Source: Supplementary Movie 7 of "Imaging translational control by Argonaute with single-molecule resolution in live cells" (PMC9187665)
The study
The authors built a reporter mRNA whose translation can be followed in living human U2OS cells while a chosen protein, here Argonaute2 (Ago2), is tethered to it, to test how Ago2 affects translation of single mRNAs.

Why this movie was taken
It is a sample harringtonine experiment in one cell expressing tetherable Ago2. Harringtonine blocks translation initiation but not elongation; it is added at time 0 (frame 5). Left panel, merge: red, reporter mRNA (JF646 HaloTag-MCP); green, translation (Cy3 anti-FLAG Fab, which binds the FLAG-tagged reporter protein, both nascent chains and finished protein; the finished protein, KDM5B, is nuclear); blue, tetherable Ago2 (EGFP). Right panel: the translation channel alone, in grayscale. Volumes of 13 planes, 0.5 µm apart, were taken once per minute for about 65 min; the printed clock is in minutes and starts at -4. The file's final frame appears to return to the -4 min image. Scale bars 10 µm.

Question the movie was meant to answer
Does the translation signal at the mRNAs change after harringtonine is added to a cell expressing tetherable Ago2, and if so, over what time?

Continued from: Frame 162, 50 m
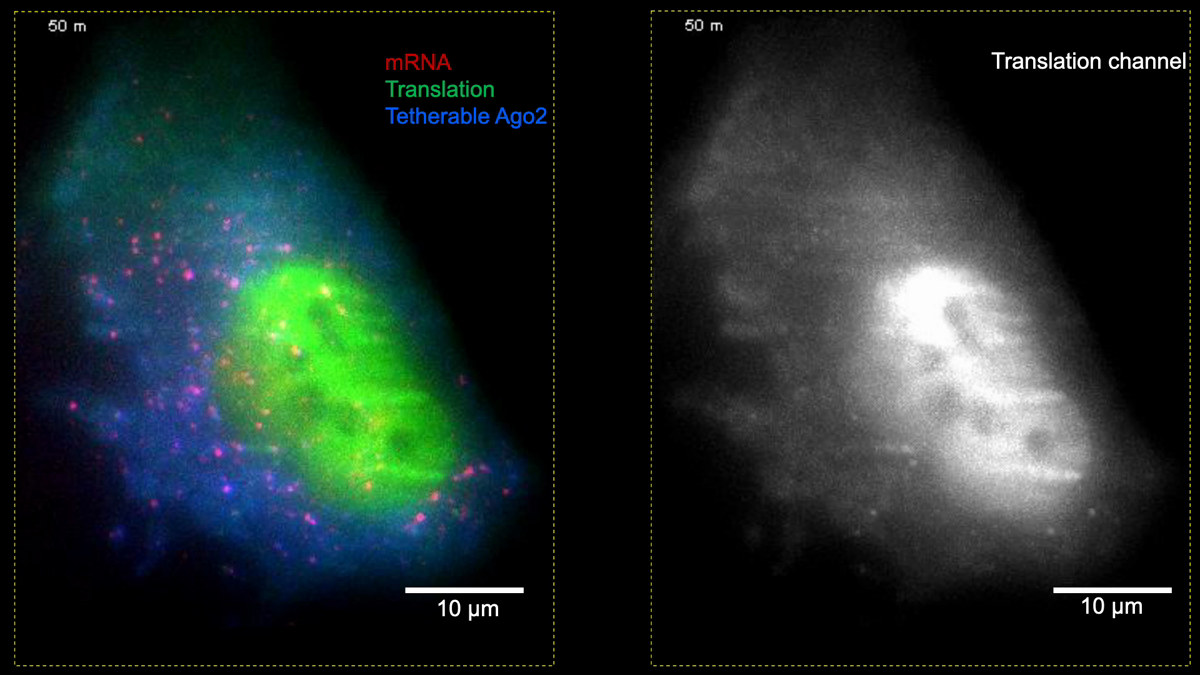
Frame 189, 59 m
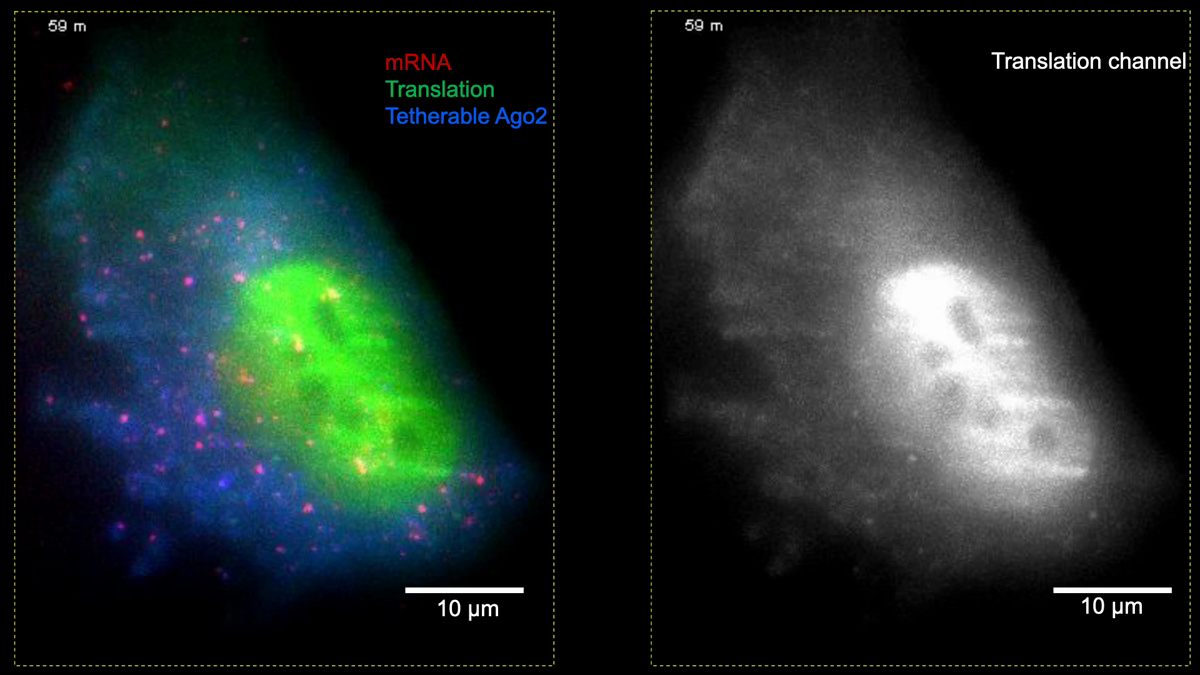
Run-off has little left to clear: between 50 and 59 min the summed Fab-spot signal changes only from about 33% to 29% of its pre-drug level, and most visible mRNAs carry no distinct Fab spot. Slightly under one mRNA in ten still does, against one or two in a hundred by chance, so a few stalled ribosomes are possible. The spot near the opposite cell edge lacks a convincing mRNA partner, and one at the lower nuclear edge lies close to an mRNA without clearly coinciding, so aggregated protein remains likelier there.

Detected mRNA spots settle about a sixth lower from 55 min than at 50 to 52 min. Movement, focus or MCP dye bleaching could explain this as well as mRNA decay. Many of those left still overlap Ago2, and the granule below the nucleus persists with Ago2 and mRNA together.

Several bright mRNA foci over the nucleus hold nearly fixed positions while cytoplasmic mRNAs rearrange. They could be transcription sites or retained nuclear mRNAs, so their Fab overlap is not evidence of translation. The Fab streak outside the lower nuclear edge varies in contrast but remains, consistent with a lasting structure moving through focus.

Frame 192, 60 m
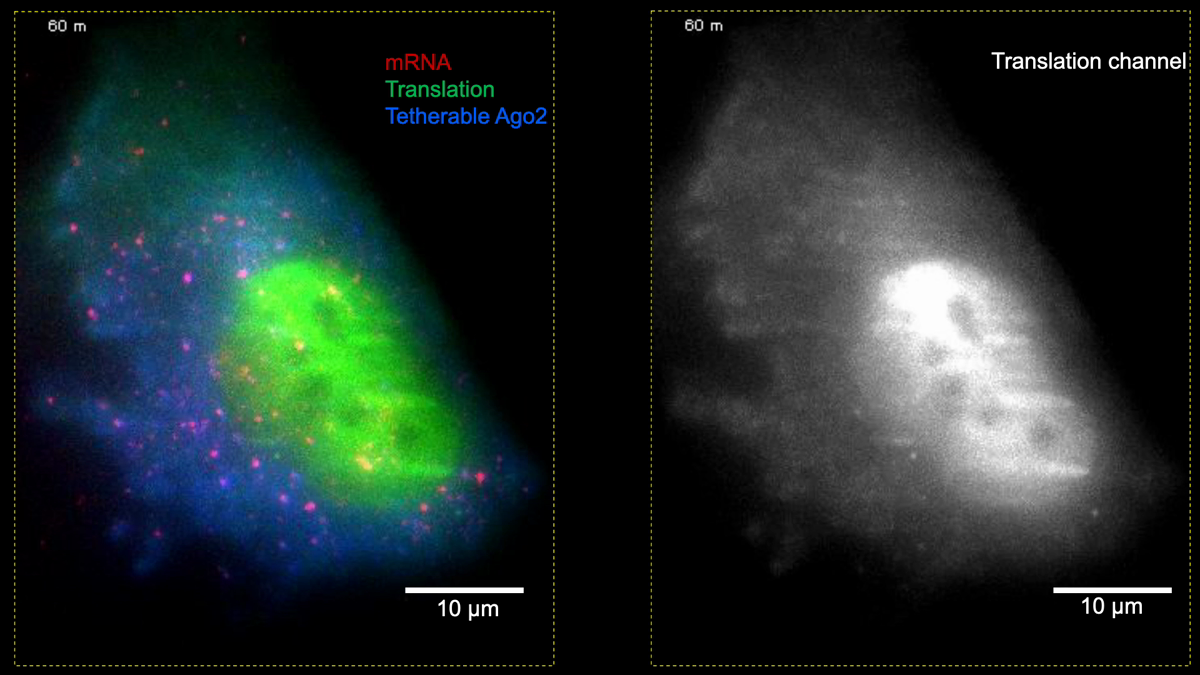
Run-off shows no further progress in this minute: the cytoplasmic Fab signal is essentially unchanged, and most mRNAs still lack a distinct Fab spot. The Fab spot at the lower nuclear edge stays in place, and its nearest bright mRNA again lies clearly apart, roughly 1–2 µm away. Since both hold nearly the same separation, the Fab spot is probably aggregated finished protein rather than chains on a stalled ribosome.

The number of detected mRNA spots is also unchanged, still about a fifth below the pre-drug level, with many beside and below the nucleus overlapping Ago2. The reporter therefore largely persists while its translation signal stays low.

The granule below the nucleus keeps both Ago2 and mRNA signal, as it has since about 30 min, so it probably holds reporter mRNA rather than meeting a passing one. The Fab streak near the nuclear edge looks more like a fold or fibre than a translating mRNA.

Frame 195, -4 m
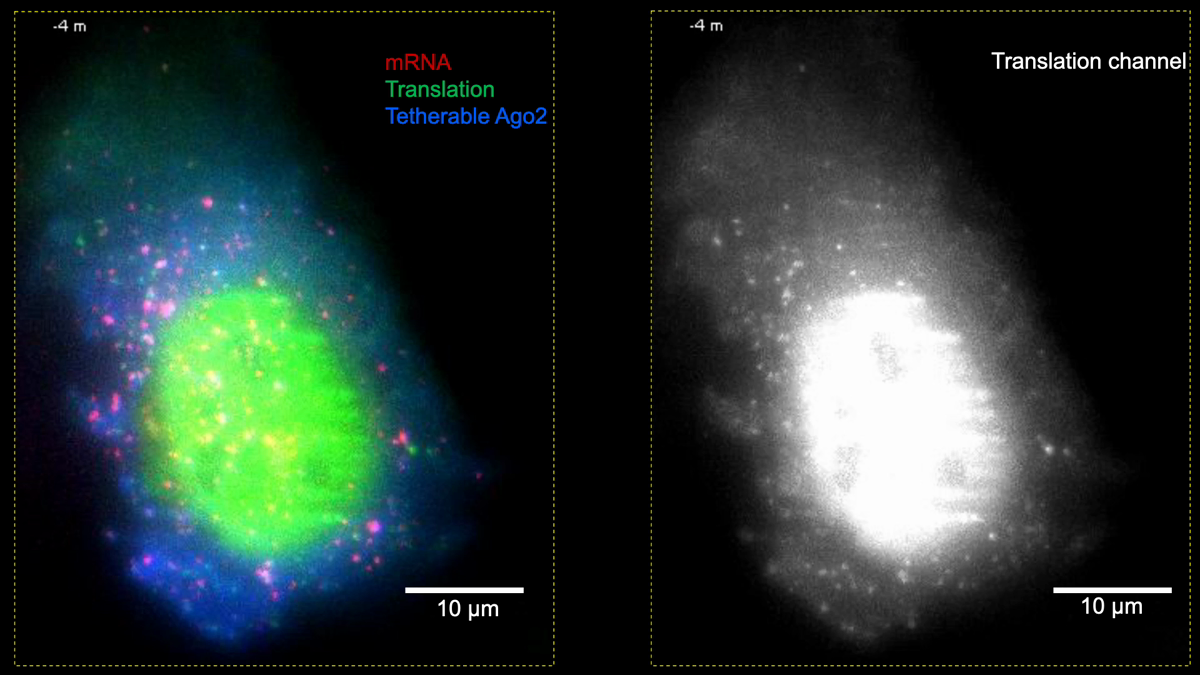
Translation has not recovered: the clock has jumped back to -4 min, so this is the untreated cell again and serves as the baseline. Before harringtonine, about four in ten cytoplasmic mRNAs carried Fab; by 60 min fewer than one in ten did, yet about four fifths of the mRNA spots remained and most overlapped Ago2. The loss therefore fits ribosomes finishing without replacement rather than mRNA decay. It was steady rather than sudden: summed Fab-spot signal reached about three quarters at 15 min, half at 32 to 35 min and a third at 50 min.

Not all fading was run-off. Fab spots on mRNAs lost about 85% of their summed signal, but spots without mRNA also lost nearly 40%, and nuclear Fab fell from saturation. Bleaching, focus or loss of Fab could cause the shared part, although diffuse cytoplasmic Fab hardly changed. The difference between the two classes is the better sign of chain release.

A bright Fab spot near the opposite edge already sits beside, not on, an mRNA here, so some spots were probably never translation sites. The nuclear bands also predate the drug, so lower saturation probably unmasked them later. The nucleus narrowed mainly between 2 and 15 min, and the lower margin retracted by 5 to 6 µm, nearly half of it between 8 and 9 min.

The slow run-off is compatible with slowed ribosomes, but only the untethered control can implicate Ago2.

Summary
Ribosomes translating the reporter mRNA expose FLAG epitopes, so Fab collects on nascent chains as a spot at the mRNA. Finished KDM5B is released and enters the nucleus. Before harringtonine (-4 min), about four in ten cytoplasmic mRNAs carried Fab, most overlapped Ago2, and the nucleus was saturated with Fab.

With initiation blocked, ribosomes should finish and release their chains. The movie fits this, slowly: summed Fab-spot signal was about 90% of its pre-drug level at 9 min, 77% at 15 min, 54% at 32 min, 42% at 41 min and 33% at 50 min, then changed little to 60 min. By the end fewer than one mRNA in ten carried Fab. mRNA spots stayed near their starting number to about 35 min and were about a fifth fewer by 60 min, too small a loss to explain the fading. A bright mRNA–Ago2 focus beside the nucleus kept its mRNA and Ago2 but lost its Fab after about 36 min.

Between 8 and 9 min the cell contracted: the lower margin pulled in by about 2.4 µm and the nucleus moved about 1.5 µm. The nucleus narrowed mainly from 2 to 15 min, which rearranged the mRNAs in view.

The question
Yes: in this cell the translation signal declines after harringtonine, gradually, from about 5 min to about 50 min, reaching half at 32 to 35 min. Comparing -4, 15, 32 and 50 min shows it best: cytoplasmic Fab spots thin out while mRNAs remain. The return to -4 min is a repeat of the baseline, not recovery.

The movie answers the question partly. It shows direction and approximate duration, but not a clean run-off rate. Fab spots on mRNAs lost about 85% of their summed signal; spots without mRNA lost nearly 40%, so bleaching, focus or loss of Fab adds to the fading. Diffuse cytoplasmic Fab hardly changed. Published rates would let a ribosome finish tagged KDM5B in about 2.5 to 10 min (PMC6816579), and in U2OS cells with another reporter and no tethered Ago2 only about 5 to 10% of mRNAs kept a bright signal at 15 min (PMC4889334). Run-off here is slower than that, through slow or paused ribosomes, incomplete block or slow drug entry. Without untethered and no-drug controls for this reporter, it cannot be assigned to Ago2.

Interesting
Some Fab spots outlast most of the run-off without a clear mRNA partner; one near the cell edge opposite the main mRNA-rich region was beside, not on, an mRNA before the drug and a spot there persisted, dimmer, to 60 min. They are probably aggregated finished protein (moderate confidence). Puromycin should release nascent chains but spare aggregates.

Parallel Fab bands cross the nucleus, already visible before the drug, and a similar streak lies just outside its lower edge from about 8 to 10 min on. In another cell of this study such streaks beside the nucleus outlasted puromycin, which cleared most nascent-chain spots within about a minute, so they are probably not translation. They could be folds pressed in by actin fibres (low to moderate confidence; the movie shows neither actin nor lamina); in other cells, disrupting the perinuclear actin cap lets the nucleus grow taller (PMC5974301). Imaging both, then relaxing actomyosin, would test this.

An Ago2-rich granule below the nucleus carried reporter mRNA from about 30 min to the end and could be a P-body (low to moderate confidence). A P-body marker would tell.

Several mRNA foci over the nucleus held nearly fixed positions late in the movie while cytoplasmic mRNAs rearranged. They could be transcription sites or retained nuclear mRNAs (low confidence, since the displayed view does not resolve their depth). Examining the original z-planes would place them, and DNA FISH or blocking transcription would distinguish these possibilities.

